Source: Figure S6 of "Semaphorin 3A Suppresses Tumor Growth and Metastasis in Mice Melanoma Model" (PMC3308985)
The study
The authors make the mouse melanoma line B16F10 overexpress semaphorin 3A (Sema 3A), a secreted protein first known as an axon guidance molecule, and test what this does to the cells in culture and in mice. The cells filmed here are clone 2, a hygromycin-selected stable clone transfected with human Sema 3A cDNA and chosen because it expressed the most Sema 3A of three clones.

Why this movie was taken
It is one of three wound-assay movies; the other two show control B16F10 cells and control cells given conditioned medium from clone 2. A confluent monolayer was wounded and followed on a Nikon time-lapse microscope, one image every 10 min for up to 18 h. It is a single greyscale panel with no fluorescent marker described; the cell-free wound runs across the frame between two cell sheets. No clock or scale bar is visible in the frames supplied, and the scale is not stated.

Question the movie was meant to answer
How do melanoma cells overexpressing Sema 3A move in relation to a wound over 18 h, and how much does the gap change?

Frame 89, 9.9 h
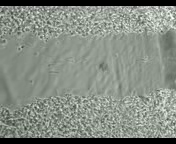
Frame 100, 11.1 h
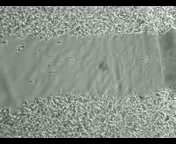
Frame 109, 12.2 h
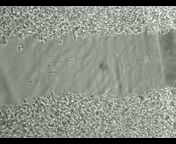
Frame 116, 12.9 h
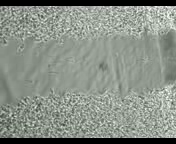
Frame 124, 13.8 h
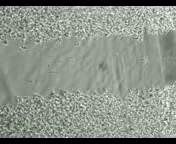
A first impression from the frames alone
A long hold gives way to steady advance on both margins, suggesting a timed release. The gap stays nearly unchanged for about 10 h, then both borders move in and later hold a steady 4-5% of starting width per hour. Simple weakening of adhesion predicts slow movement from the start; a hold followed by advance fits better with depletion of the signal, receptor loss, slow matrix deposition or a density threshold. The conditioned-medium cells reportedly also wait, which makes a shared medium-dependent timer possible. That Sema 3A is the timed component is inference.

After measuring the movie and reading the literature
Semaphorin-rich melanoma sheet waits, loosens throughout, then advances
In the one movie of melanoma cells overproducing semaphorin 3A, the wound hardly changed for about 10 hours, then both edges advanced steadily while cells throughout both sheets, not only at the wound, became restless; whether semaphorin sets the delay was not tested.

What cannot be shown comes first. There is one movie per condition, and no test of medium exchange, dose, receptor level or a vector clone. The timer is therefore untested. A test I could run, whether movement inside the sheet comes before the margin advances, did not support a lead.

The hold itself is real in 1 of 1 clone 2 movie and on both margins. After removing duplicates, the gap stays at 98-100% of its starting width to 10 h and ends at 58-66%, depending on threshold. A hinge fits better than a line or power law. The break is at 10.6 h (10.2-11.2), with zero slope before and 4.6% of starting width per hour after. Two results count against a clean release: the stricter threshold loses about 5% in the first three hours, and 16 stretches of margin start anywhere from 8.3 to 14.1 h.

The second finding concerns the cells behind the wound. They are quiet for about six hours, then rearrange strongly. In clone 2 the loss of texture correlation deep in the sheet is as large as beside the margin (0.39 and 0.41), and the same holds in the conditioned-medium movie (0.37 and 0.35). In control it is mainly at the edge (0.05 and 0.33). That is 2 of 2 treated movies and 0 of 1 control. Control still shows some graded inward change at intermediate depth. Steady contrast and fixed grooves in the gap argue against focus change or drift, though compressed low-resolution video leaves room for doubt.

The conditioned-medium cells do not wait. They close at 1.6% per hour, then 3.8% after 9.0 h. Control lags one to two hours and accelerates. The full hold repeats in 0 of 2 other movies; late deep-sheet movement repeats in 1 of 2.

The pattern suggests a change across the sheet rather than at the edge alone. Recovery from medium or handling, a prolonged ordinary lag, crowding, or a trait of this clone could each produce it. Antibody rescue in Fig. 2B links Sema 3A to total closure at 18 h, not to the delay. Ligand depletion is awkward in cells that keep secreting it, and Sema 3A contraction persisted in glioma cells.

The paper gives endpoints and calls the conditioned-medium phenotype similar to clone 2. Time-varying wound closure is known (PMC7991799). What remains new is narrow: a ten-hour hold in this clone and deep-sheet loosening in two treated movies. A medium swap at 6 h, with and without anti-Sema 3A, using a vector clone and replicates, would decide.

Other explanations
1) Medium or handling effect (serum, spent medium, warming/CO2 recovery), ~0.3: would affect a whole sheet and is shared by clone 2 and CM. Serum in this assay is not stated in the passages read. Against: deep control sheet stays quiet, though control may be from another session.
2) Ordinary wound lag, prolonged in slower cells, ~0.25: control also lags then accelerates (0.04, -2.1, -3.7, -5.3 px/h in successive 2-h windows), and its gap too fits a soft hinge. Clone 2 margin blocks start over ~6 h, which is less like one timer. Against: zero slope for ~10 h and a much better hinge than power-law fit.
3) Density or proliferation threshold, ~0.15: bright-spot density rises ~10% in clone 2 (weak proxy). Against: control spots rise too; clone 2 viability is 43% of control (Fig. 4B).
4) Trait of one hygromycin clone, ~0.1: CM on parental cells argues partly against.
5) Artefact for the gap hold, ~0.03; for the deep loosening, ~0.15: drift, duplicates and contrast are excluded as far as measured, but 176x144 compressed video may hide small motion unequally, and control has higher contrast and narrower sheets in view.
Slow matrix deposition is untested. Likelihoods are rough and overlapping.

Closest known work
Nearest opened: PMC7991799, 10-min sampling of scratch wounds in 10 lines: closure is non-linear, early behaviour heterogeneous, linear in a mid window. Same: rate changes with time. Differs: constant or decelerating patterns, no B16F10 or Sema 3A. Left as new: a ~10-h hold in this one clone, and deep-sheet loosening in clone 2 and CM but not control.
PMC3308985 (opened, source): endpoint slowing only.
PMC3167843 (opened): scratch damage mobilises submarginal cells; discusses acceleration phases; epithelial, no late sheet-wide change.
PMC5274681 (opened): Sema 3A alters MDA-MB-231 scratch closure by substrate; endpoint and 1-h tracks.
PMC3427296 (opened): Sema 3A contraction of U87MG persists, Sema 3F's is transient.
PMC8004947 (opened): MMP-7 cleavage of the Sema 3A-plexin-neuropilin complex releases prostate cells; a lead only.
PMC8064576 (opened): endothelial wound closure with phases under ion-channel block.
PMC9577106, PMC7591531, PMC7026004 (listing only): unjamming of cell layers.

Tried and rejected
Dropped from my first version: 'sheet loosening precedes margin advance by 1.5-2.5 h'. It compared unlike criteria; the matched test gave 8 of 16 blocks at 25% and 12 of 16 at 50% in clone 2, 5 of 16 and 10 of 16 in CM. Deep before near-margin loosening in clone 2 was 11 of 16 (p 0.21) at 25% and 13 of 16 (p 0.021, median 1.1 h) at 50%; several comparisons were made and blocks are not independent, so I claim only no wound-to-interior wave. Control deep timing is not meaningful at an amplitude of 0.05.
Rejected: gradual closure from zero in clone 2; drift or duplicates as cause (the central dust is in all movies and probably camera-fixed, so gap grooves are the control); directed flow toward the gap; 'CM cells also wait'. 
Unusable: control widths after ~9 h, control block onset in a check (failed), strong blur (correlation range too compressed), 10% whole-frame level in a check (caught by early settling). 
Depth caveat: control does show some inward decline to 28 px in a check (0.80 to ~0.62), so its contrast with clone 2 is graded, not absolute.

